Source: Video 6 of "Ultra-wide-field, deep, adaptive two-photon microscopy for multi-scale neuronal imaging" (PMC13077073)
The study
The authors build a two-photon microscope with a very large field of view (8 mm diameter) and test it in the brains of living mice, imaging neuron structure, blood vessels and neuronal calcium activity at several scales and depths.

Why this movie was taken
It is the deep-layer test of calcium imaging in separate regions. Awake, head-fixed mice, able to move in an air-floating cage, are imaged through a cranial window. Cortical neurons express the calcium indicator GCaMP6s under the Thy1 promoter (grey; brighter when calcium rises). The frame shows four panels in a 2 x 2 layout, taken to be the four regions of one hemisphere, up to 5.56 mm apart; which panel is which region is not labelled. Depth 519 µm, laser power 250 mW, acquisition 7.07 Hz, each region about 0.5 x 0.5 mm. No clock or scale bar is printed, playback speed is not stated, and many file frames appear to be duplicates.

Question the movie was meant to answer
At this depth, can calcium signals of individual neurons be followed in four distant regions at once, and how do they change over time in each?

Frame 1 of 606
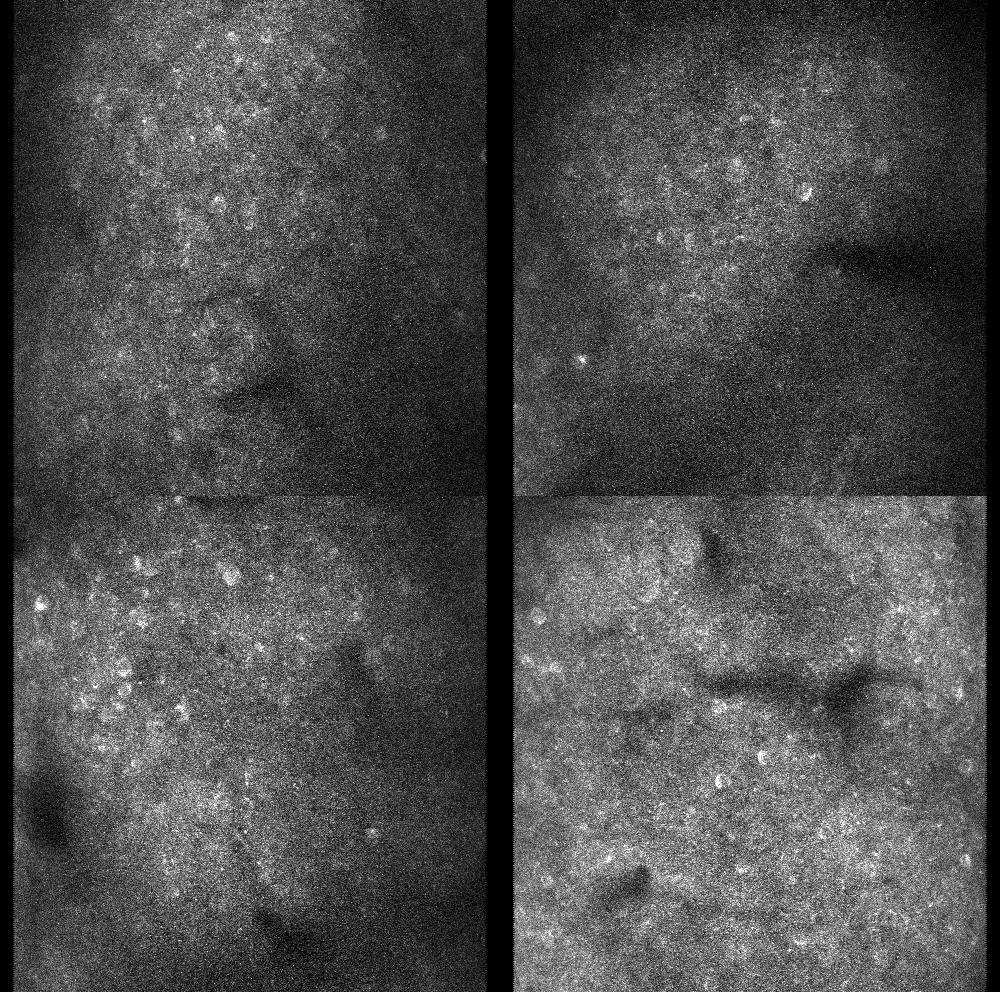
The tissue is the cortex of an awake mouse, about half a millimetre down, which is near the layer 4/5 border or upper layer 5 in many cortical areas. Thy1 drives GCaMP6s mainly in excitatory pyramidal neurons. When such a cell spikes, voltage-gated channels admit calcium, GCaMP6s binds it and brightens within a few hundred milliseconds, then fades over a second or more as pumps clear the calcium. The signal is therefore a slow, smoothed record of firing, and the test is whether single cells can be followed this way in four distant regions at once.

In this frame a minority of neurons stand out in each region. Several somata are rings or crescents, as expected when the indicator fills the cytoplasm but stays out of the nucleus. The lower-left region has a cluster of bright somata, while the upper-right has only a few. The diffuse glow between them is neuropil, the mesh of dendrites and axons, plus some out-of-focus light. Dark branching bands are probably unlabelled blood vessels, or shadows of vessels above, so the dim areas need not be silent. One frame cannot separate firing from high resting calcium or strong expression; dim neurons may simply be at rest.

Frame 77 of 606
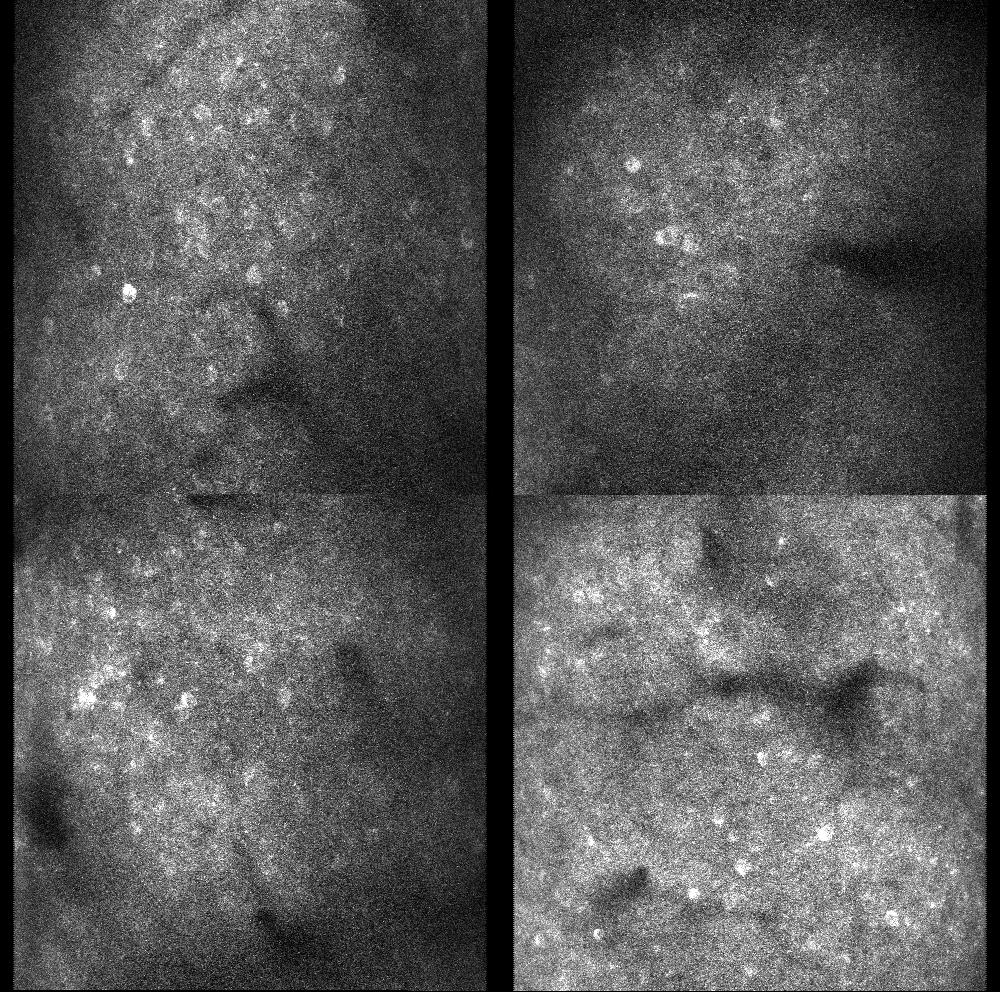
Different neurons take turns being bright, and the largest change is a burst shared between regions. Around frames 15 to 21 many upper-right and lower-left somata brighten together and then fade, while the upper-left and lower-right change their own bright cells. Later turns are smaller. In the lower-right, two neighbouring somata below the branching vessel brighten and fade as other cells light up, first near the left edge and later lower down. Much of this fits spike bursts followed by calcium clearance, and it argues against fixed strong expression for many cells.

A shared change of depth is the main alternative. All four regions belong to one brain, so a small axial movement would bring a new set of cells into focus in each at the same moment. Shifts of several micrometres are known in awake, head-fixed mice (PMC7318612). The main vessels hold their shape, so large displacement is unlikely, but in the upper-left fine vessel shadows lengthen slightly.

By the end, neuropil has risen in all four regions together. Shared input linked to arousal or movement is one guess, but a change in excitation or depth could look similar.

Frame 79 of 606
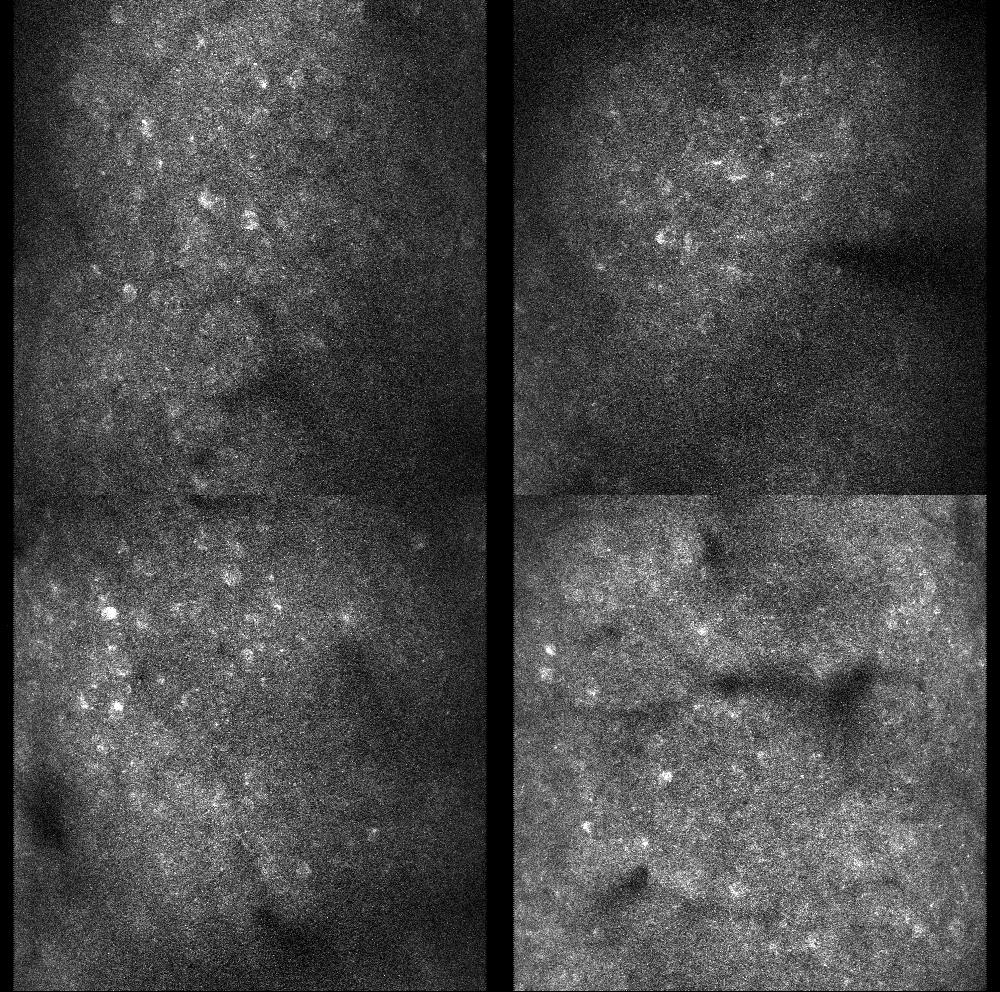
Another set of neurons becomes prominent in all four regions at once, while the cells active just before return toward rest. In the lower-right, the bright somata in the lower half fade almost into the neuropil, and two stacked cells near the left edge, one below the branching vessel and another lower left brighten instead. In the upper-left, the brightest soma falls to a faint ring as two cells above it light up; the ring shows the cell is still near focus, so its calcium has probably dropped. One lower-left soma, already visible, brightens strongly, probably from new spikes.

Thy1-driven GCaMP6s loses half its signal in roughly 0.4 to 0.65 s (PMC4177405), so such complete fading within two acquisition cycles (about 0.3 s) is unlikely; more real time has probably passed, or the focal plane has shifted.

Neuropil dims by nearly the same fraction, 17 to 19 percent, in every region. A shared cause is therefore likely: falling arousal-related input, a small change in depth, or a change in excitation. The vessels stay in place, which argues only against sideways movement.

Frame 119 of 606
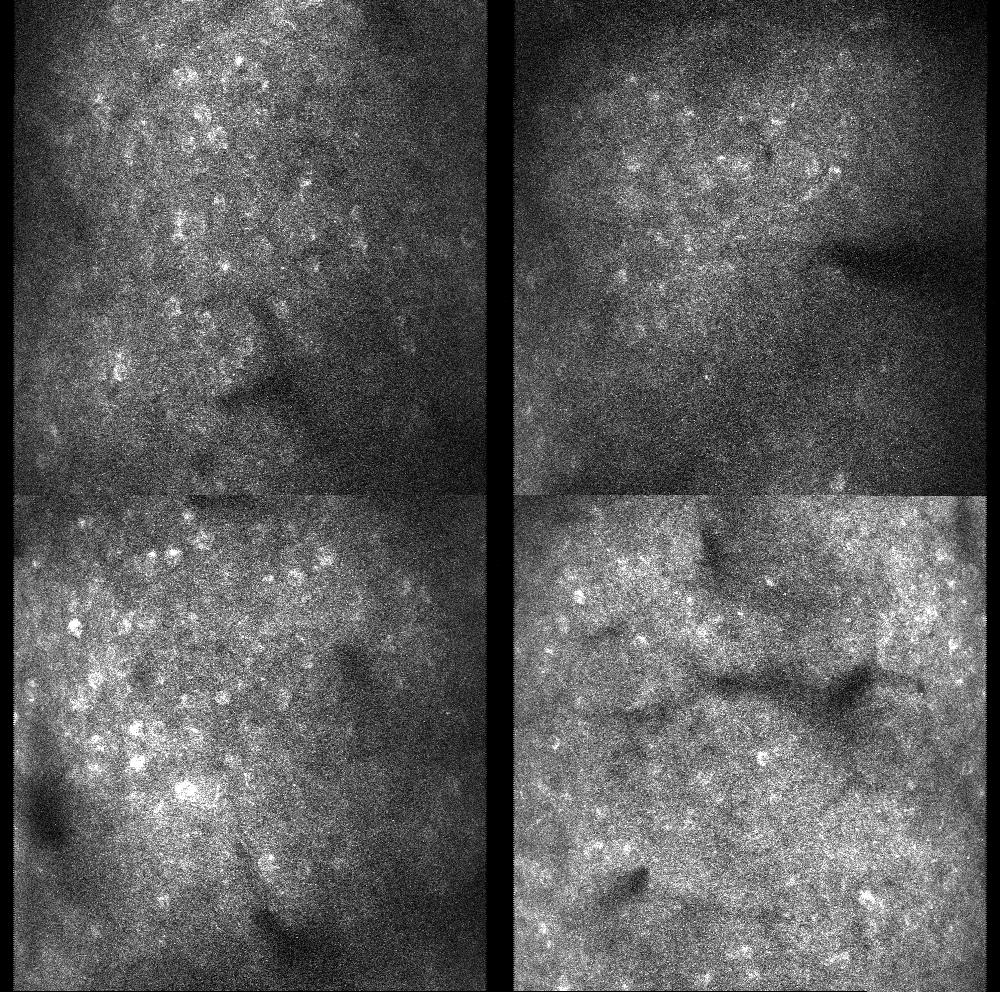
Neurons in the upper-right and lower-left become prominent together and then fade, and the other two regions change in the same steps, only less strongly. Groups return more than once between frames 79 and 119, most strongly at frame 105, when many somata in both regions intensify in the same places. At that peak the upper-left also has about twice as much bright soma area as just before, and the lower-right gains a few somata near its right edge.

Population bursts followed by calcium clearance could produce this, driven by movement, arousal or long-range cortical and thalamic input. But simultaneous switching in all four regions is also what a small axial movement of the whole brain would give, by bringing one layer of cells into focus everywhere. Lower-right neuropil hardly changes at the peak, so a simple change in laser power or detector gain does not explain it.

By frame 119 a different state has begun. Neuropil rises in all four regions, including the upper-right, where few somata are bright, and the leading lower-left cells are partly different. The main vessels hold position, but they say little about depth.

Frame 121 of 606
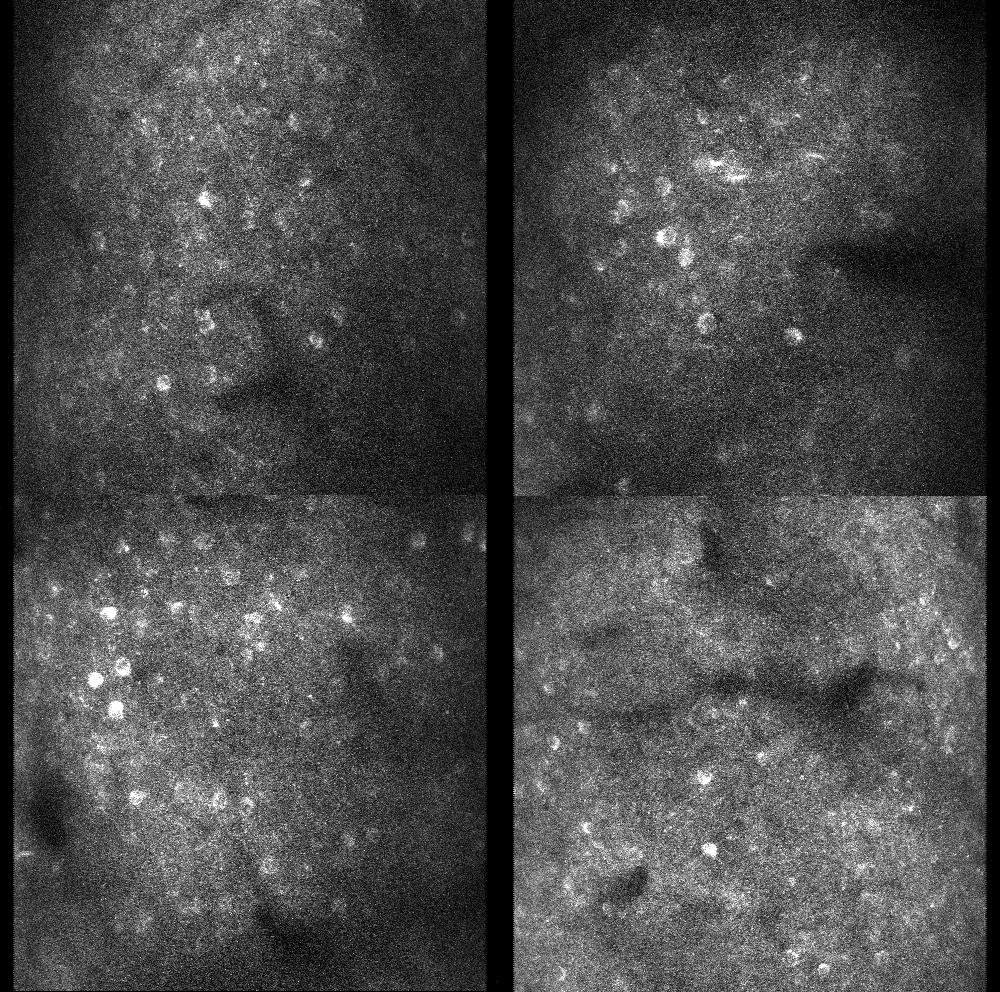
The upper-right neurons become prominent as a group: several round somata with darker nuclei brighten beside and below the region's centre. The other regions change in the same step. A tight group of four takes over in the lower-left as the former leaders fade, two somata below the branching vessel light up in the lower-right, and neuropil drops by about 14 to 19 percent in all four. The switch is therefore shared, not a local upper-right event.

Spike bursts recruited by a common input, as widespread neuropil input wanes, would fit. So would a small axial shift of the brain, because nearly all the turnover happens at once and GCaMP6s fades too slowly to explain it without skipped time. Fine dark branches, probably small vessels, also change in the upper-left and lower-right, which calcium alone should not do. Large vessel shadows survive small depth changes, so their stability does not exclude this. A few somata, including one in the upper-left and one at the lower-right's left edge, persist.

The flattened upper-right profiles appeared in the same places in earlier bursts, so they are real cells or processes, not a trace of brief movement.

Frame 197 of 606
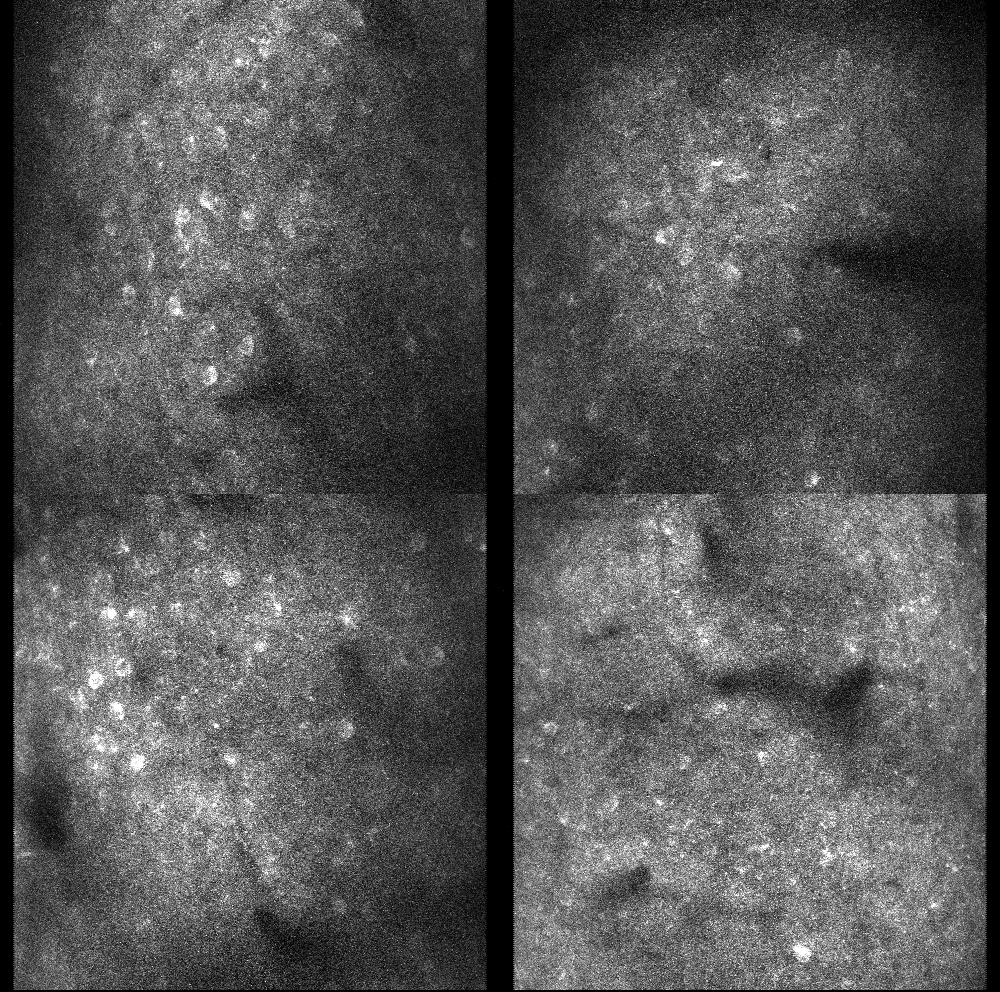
A familiar group of neurons comes and goes several times. The tight lower-left foursome dims and returns in the same places around frames 125, 143, 161 and 181, and at least three of its members are bright again at the end. Each return brings back the upper-right group too, including its flattened profiles. Return in place shows that the same cells are revisited and excludes a lasting focus shift. It does not separate renewed firing from the brain moving back to one depth.

In the upper-left, new ring-shaped somata light up around one persistent cell while others fall quiet. In the lower-right, scattered somata flare, some during a lower-left return at 143, then give way to different cells; spike bursts are likely for some of them.

Between these returns, neuropil brightens in all four regions together, near frames 155, 173 and 193 to 197, when the upper-right and lower-left groups are mostly weak. Only at the end do a neuropil rise and the two groups overlap. Arousal- or movement-related input could raise neuropil everywhere. A change in depth or excitation could contribute, as all regions rise by similar fractions.

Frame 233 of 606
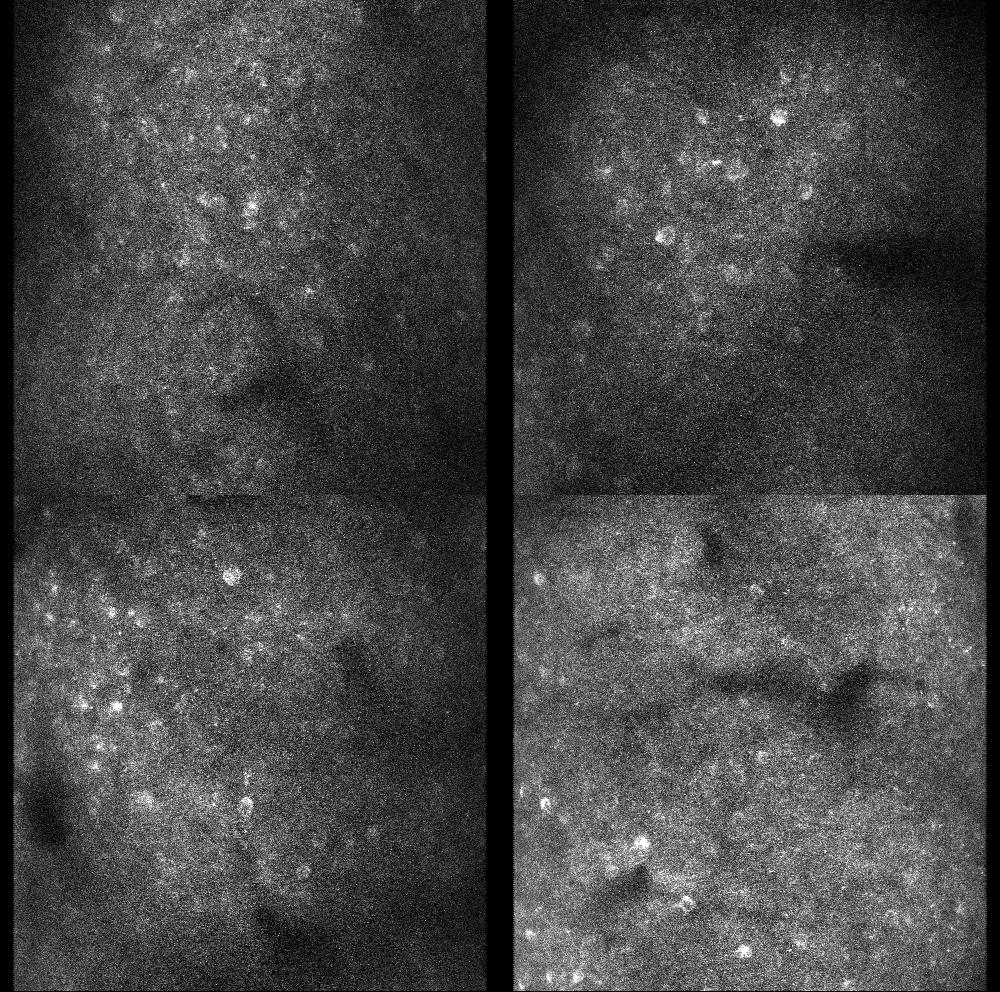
Activity seems to pass from one part of the cortex to another. Lower-right neurons build up first: two touching somata below the branching vessel flare, then other cells take over, and near frame 215 many scattered somata brighten together as the neuropil peaks. That probably reflects strong shared input recruiting local firing. Neuropil also rises in the other regions then, but the upper-right has few bright somata and the lower-left is weaker than at the start.

The lower-right then falls almost silent, and upper-right and lower-left clusters brighten together near 227, as they have repeatedly before, with the same cells leading. The foursome and the upper-right flattened profiles return as part of one set.

Shared input could pair these regions, and the lower-right peak, with so many somata brightening in one step, is hard to explain without firing. But each recurring set also matches what one depth would show, so alternation between regions may partly be the focal plane moving between layers of cells.

By now the lower-left cluster is fading, a few somata fire around the lower-right's small vessel, and the upper-left rings have sunk into dim neuropil.

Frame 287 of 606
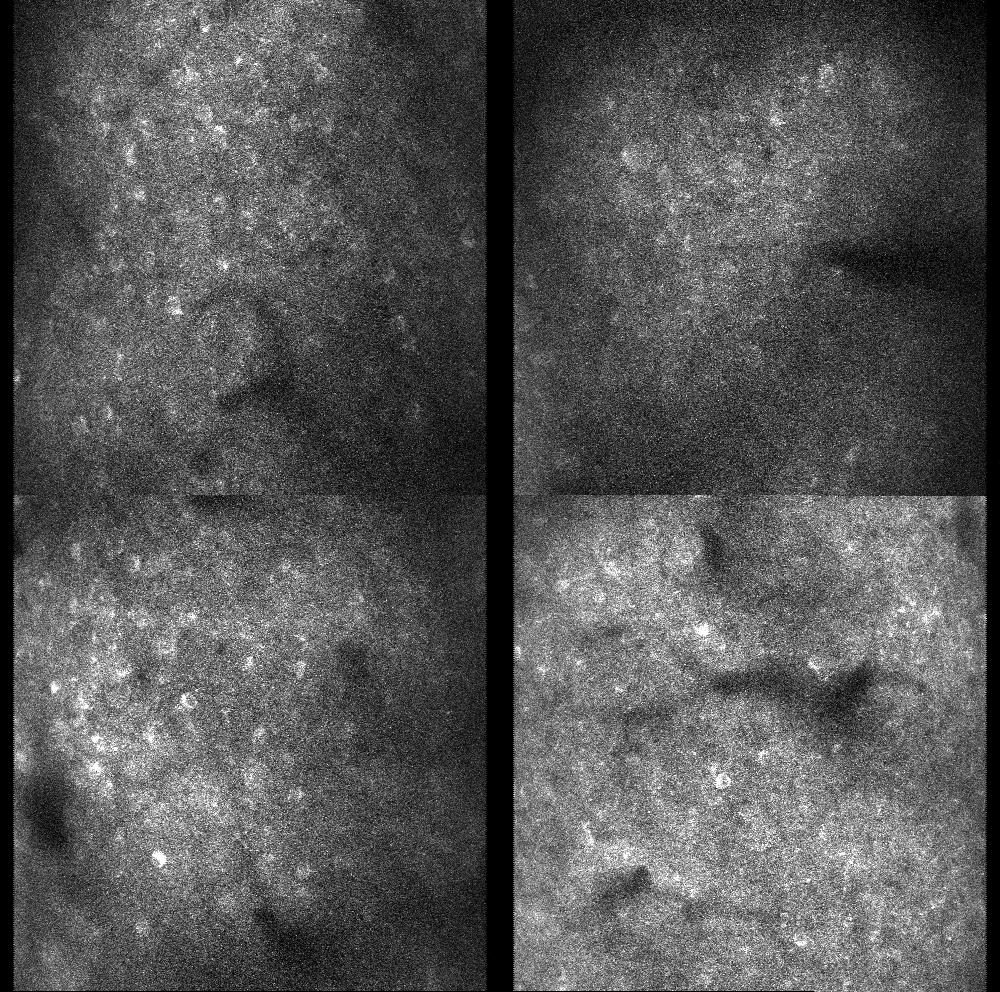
The strongest event of this interval comes early: near frames 237 to 239 many upper-right and lower-left somata, including the foursome, brighten intensely together, with smaller changes in the other two regions. They then weaken, partly return near frames 251 and 275, and fade. The recurrence in place fits renewed firing of the same cells. It also fits a repeated return of the same depth, since all four regions switch together.

Other changes are more local. The lower-left surges with its neuropil near 259 while the lower-right has few active somata, and lower-right neurons brighten in a shifting sequence, some near the left edge and others elsewhere, each probably a separate spike burst.

After a general lull at frame 279, neuropil rises by about a quarter in all four regions, upper-right included. Somata do not follow uniformly: many upper-left and lower-left cells brighten, the lower-right shows only scattered ones, and the upper-right's earlier leaders sink into the glow. Widespread arousal- or movement-related input could raise dendritic and axonal calcium this way. But the vessel shadows brighten along with the tissue and the rise is similar everywhere, so a change in excitation or depth remains possible.

